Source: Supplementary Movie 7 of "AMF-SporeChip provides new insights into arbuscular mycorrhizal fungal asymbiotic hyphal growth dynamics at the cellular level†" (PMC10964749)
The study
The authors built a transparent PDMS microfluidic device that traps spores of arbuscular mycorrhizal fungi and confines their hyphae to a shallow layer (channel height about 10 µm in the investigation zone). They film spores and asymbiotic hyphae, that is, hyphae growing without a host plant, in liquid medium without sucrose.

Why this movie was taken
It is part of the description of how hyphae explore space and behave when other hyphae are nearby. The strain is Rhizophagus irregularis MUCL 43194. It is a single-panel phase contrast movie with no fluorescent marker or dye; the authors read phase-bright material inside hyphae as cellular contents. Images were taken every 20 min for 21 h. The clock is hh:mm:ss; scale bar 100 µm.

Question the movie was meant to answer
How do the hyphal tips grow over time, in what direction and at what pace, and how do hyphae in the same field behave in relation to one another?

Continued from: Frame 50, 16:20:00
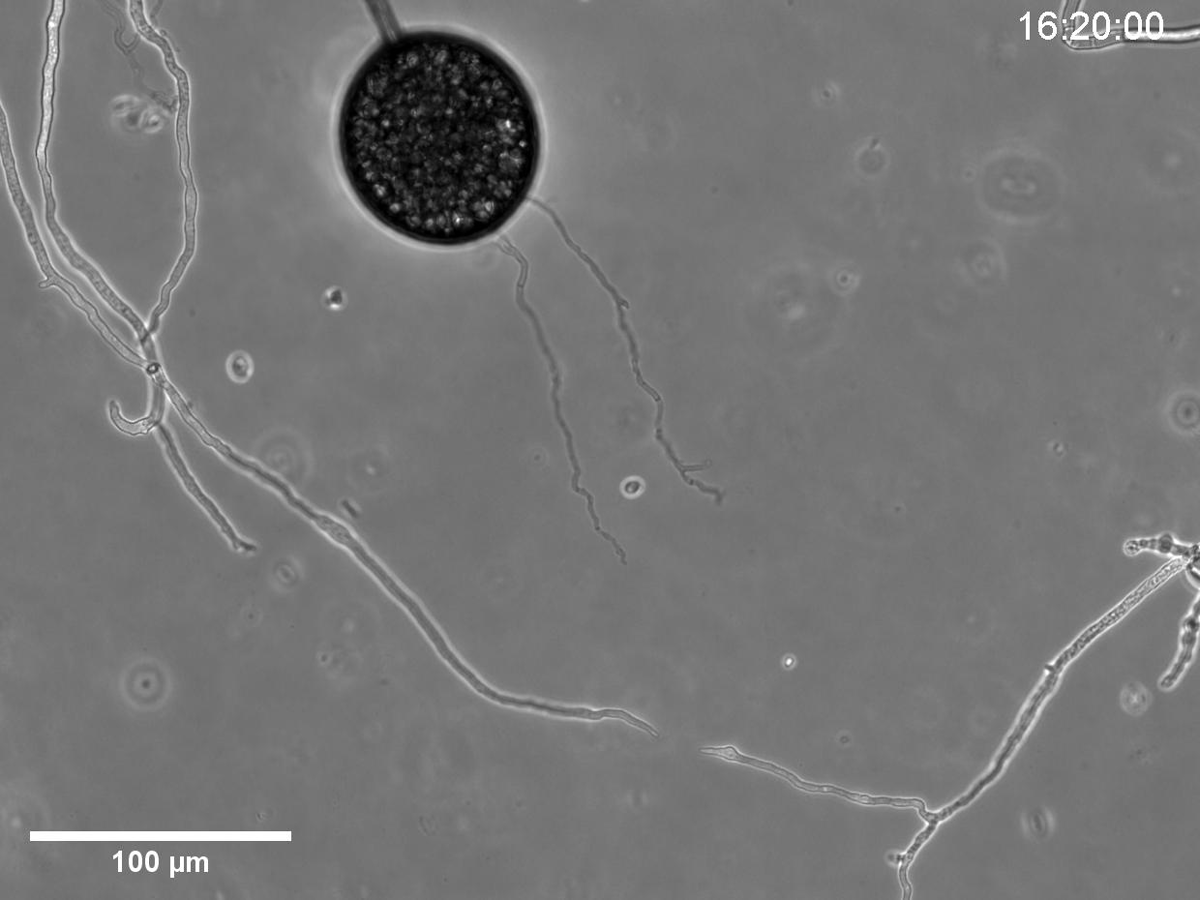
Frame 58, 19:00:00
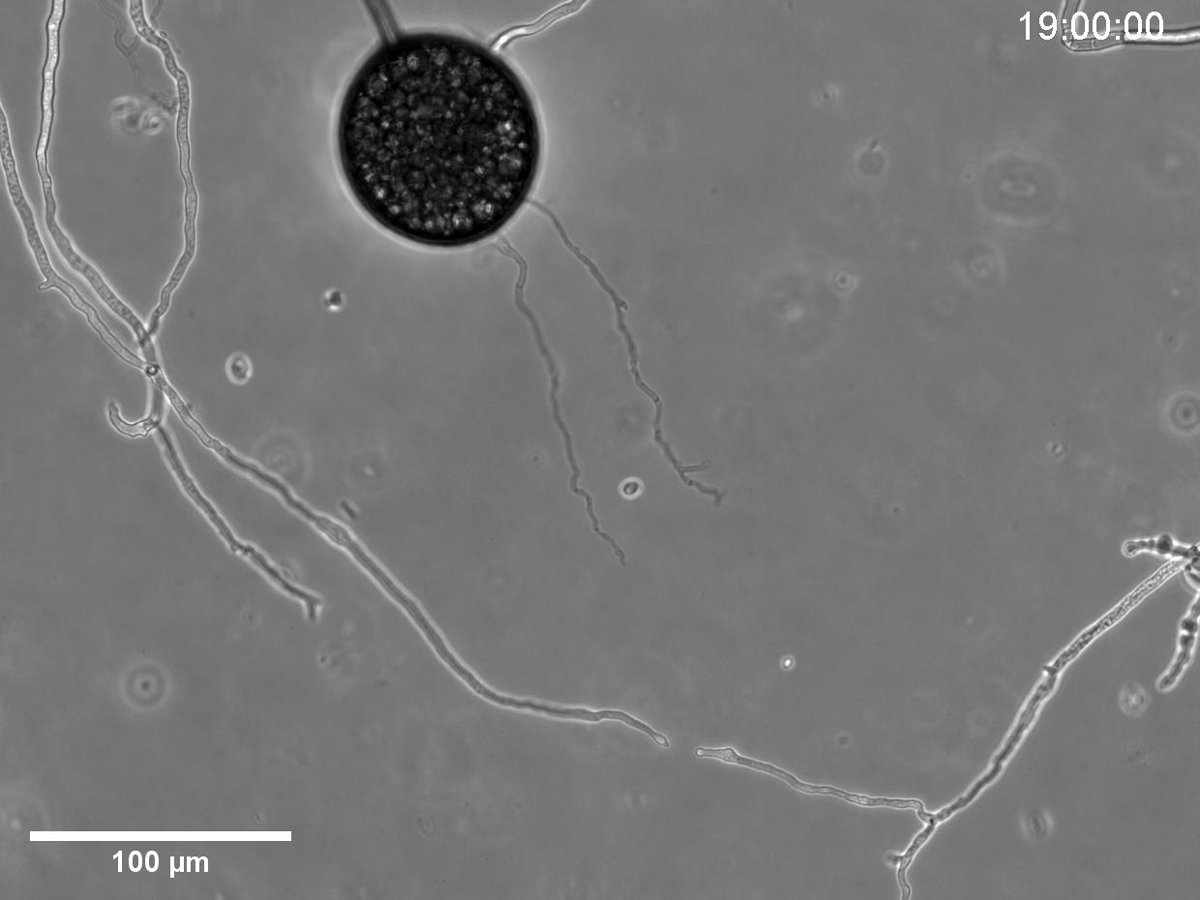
The fungus has come out of its near-rest, again by restarting stopped apices. After 16:40 the hook's lateral branch pushed out a fresh tip beyond its small knob, gaining about 34 µm by 18:40 at roughly 0.3–0.4 µm/min, slowing to about half that around 17:40. That apex then stopped, and by 19:00 a new outgrowth of about 5 µm had left its flank a few micrometres behind the end. A halted apex here remains able to reorganise secretion, either at its point or just behind it.

A thicker hypha, probably growing from outside the field, entered at about 16:40 and ran towards the spore at roughly 0.4–0.5 µm/min, reaching its edge by about 18:00. It has not emerged opposite, but the dark spore could hide growth over, under or along the wall, so neither attraction nor penetration is shown.

The long hypha gained about 4–5 µm, mostly by 17:40; its end swelled into a small phase-bright bulb, and a narrower tip then appeared ahead of it. The facing branch gained about 1–2 µm, then its point rounded into a phase-bright cap from about 18:20. The gap is now near 12 µm. Continued convergence strengthens the case for mutual sensing, though these tips remain slow and have not touched.

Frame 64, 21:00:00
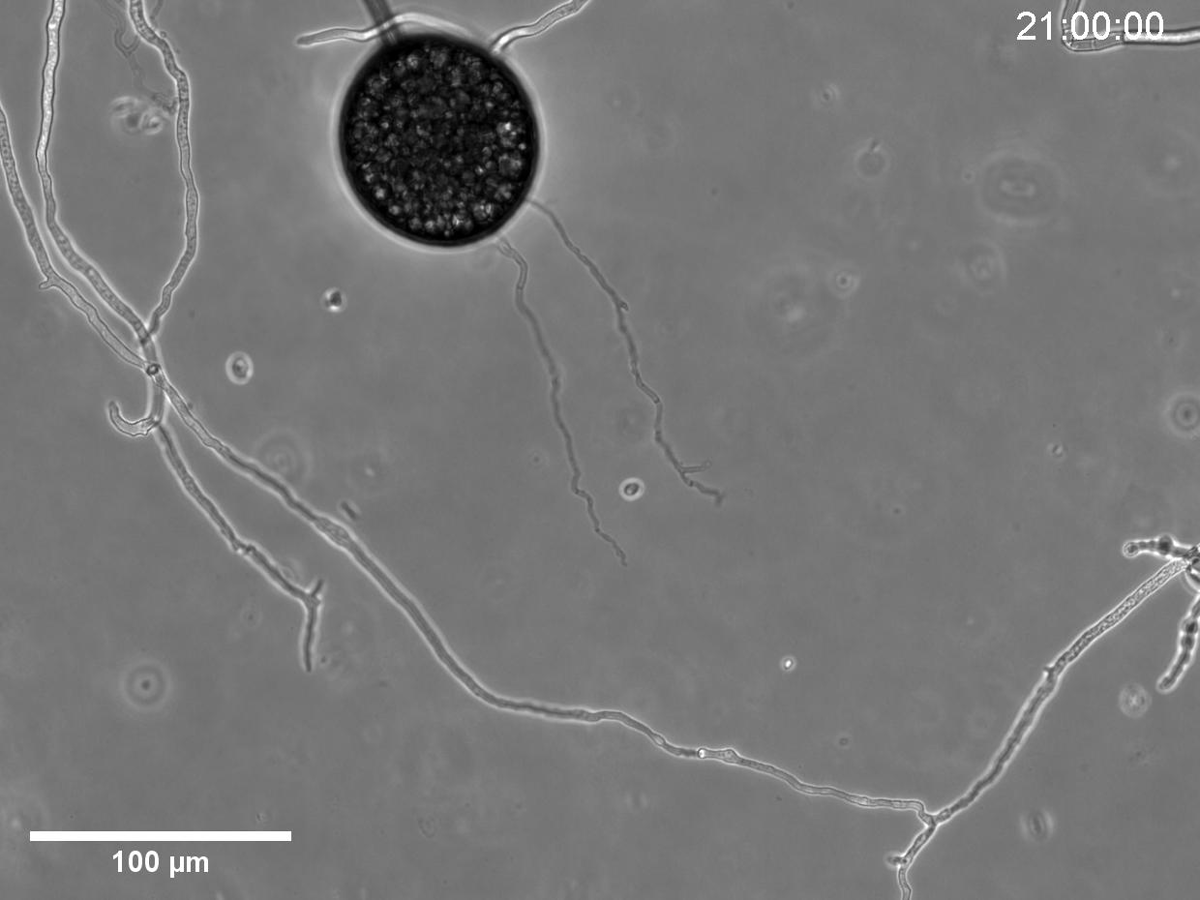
The fungus has brought two facing apices into tip-to-tip contact, the movie's best evidence for mutual sensing. The facing branch held still while its cap rounded up and brightened, and the long hypha grew about 11 µm as a slim tube that curved onto it, speeding up to about 0.2 µm/min. Their gap narrowed from 12 to about 6 µm by 20:20, to 1–2 µm at 20:40, and had closed by 21:00. The authors call this pair a tip-to-tip anastomosis. In the last frame, though, the cap is still outlined where the tubes abut and no cytoplasmic flow is resolved, so contact is shown but an open connection is not.

The hypha that reached the spore, or a branch of it, skirted the spore's edge in another focal plane from about 19:20, crossed the subtending hypha by 20:20 and ran on at about 0.6 µm/min. It thus passed these structures without fusing visibly, and penetration of the spore looks unlikely.

The outgrowth behind the end of the hook's lateral branch added about 20 µm, mostly by 20:00. A second, shorter one emerged from the opposite flank by 20:00 and reached about 5–8 µm. The stalled apex was thus replaced by two secretion sites just behind it.

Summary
*Rhizophagus* explored its channel with a few apices that extended, paused and restarted, while most visible tips stayed still. Growth without a host is known to draw on stored lipid, but no reserve depletion was visible here. A stub curled into a hook and stopped by 01:00. The long hypha resumed around 02:00–02:20, turned after 04:40 and halted by 06:40. Near 05:20 the distant side branch it had turned toward began to push out a point, which crept forward by about 8 µm over the next 13 h. By 07:00 the hook had branched behind its stalled tip. Around 10:00 three apices grew at once, and by 10:40 one had reached the thick hypha. From about 12:00 the network was nearly at rest. After 16:40 the hook's branch restarted and a new hypha entered, later skirting the spore. The long hypha and the distant side branch met tip to tip between 20:40 and 21:00. Older segments generally kept their place, as expected of extension confined to the apex. Activity was probably set by where each hypha focused secretion; how supply was shared remains unknown.

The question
The movie answers this partly. Pace and direction are clear: active tips extended at about 0.2–0.7 µm/min, in bouts separated by pauses lasting up to hours, while the distant branch crept at 0.01–0.02 µm/min. The long hypha gained about 175 µm over 21 h (roughly 0.14 µm/min on average), ran straight until about 04:40, then turned (frames 03:00 to 11:00). There was no common heading.

Interactions varied. One tip bent into the thick hypha and stopped (11:00); the thick hypha then shifted nearly 1 µm toward it, which suggests adhesion. Facing tips converged in stops and starts and met end to end (05:40, 16:20, 21:00), and another hypha passed the spore and its subtending hypha. The authors read the facing pair as directed growth followed by tip-to-tip anastomosis. Convergence and contact are clear in these frames; an open connection is not, because the movie ends at contact, before any cytoplasmic flow is seen. In another movie of the study, a tip-to-side fusion lost the wall at its junction within two to three hours, whereas the tip on the thick hypha here was still outlined ten hours after contact.

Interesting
1. Restarting the long hypha left a swelling with a narrower tip ahead, and the distant branch likewise grew a narrow point from an apex already swollen. Secretion may spread across a stalled apex before refocusing. I am moderately confident of the pattern but less sure of the mechanism. Faster imaging with a vesicle dye such as FM4-64, if it loads well, could test it.

2. The distant branch began to extend within about 40 min of the long hypha's turn, with the tips still about 80 µm apart, and the pair then closed end to end over some 15 h. This could reflect mutual sensing before anastomosis. I am moderately confident of sensing, less so of its range, since one coincidence could be chance. Approach angles and restart times could be compared with randomised paths, and longer filming with dye or photobleaching could test whether contents become continuous.

3. Stopped apices stayed usable for hours, and separate tips fell quiet together around 12:00–16:40. A shared change in supply or medium could cause this, but with so few tips coincidence is likely enough that I have low confidence. Many networks could be tracked with lipid staining, and one hypha severed to see whether others respond.

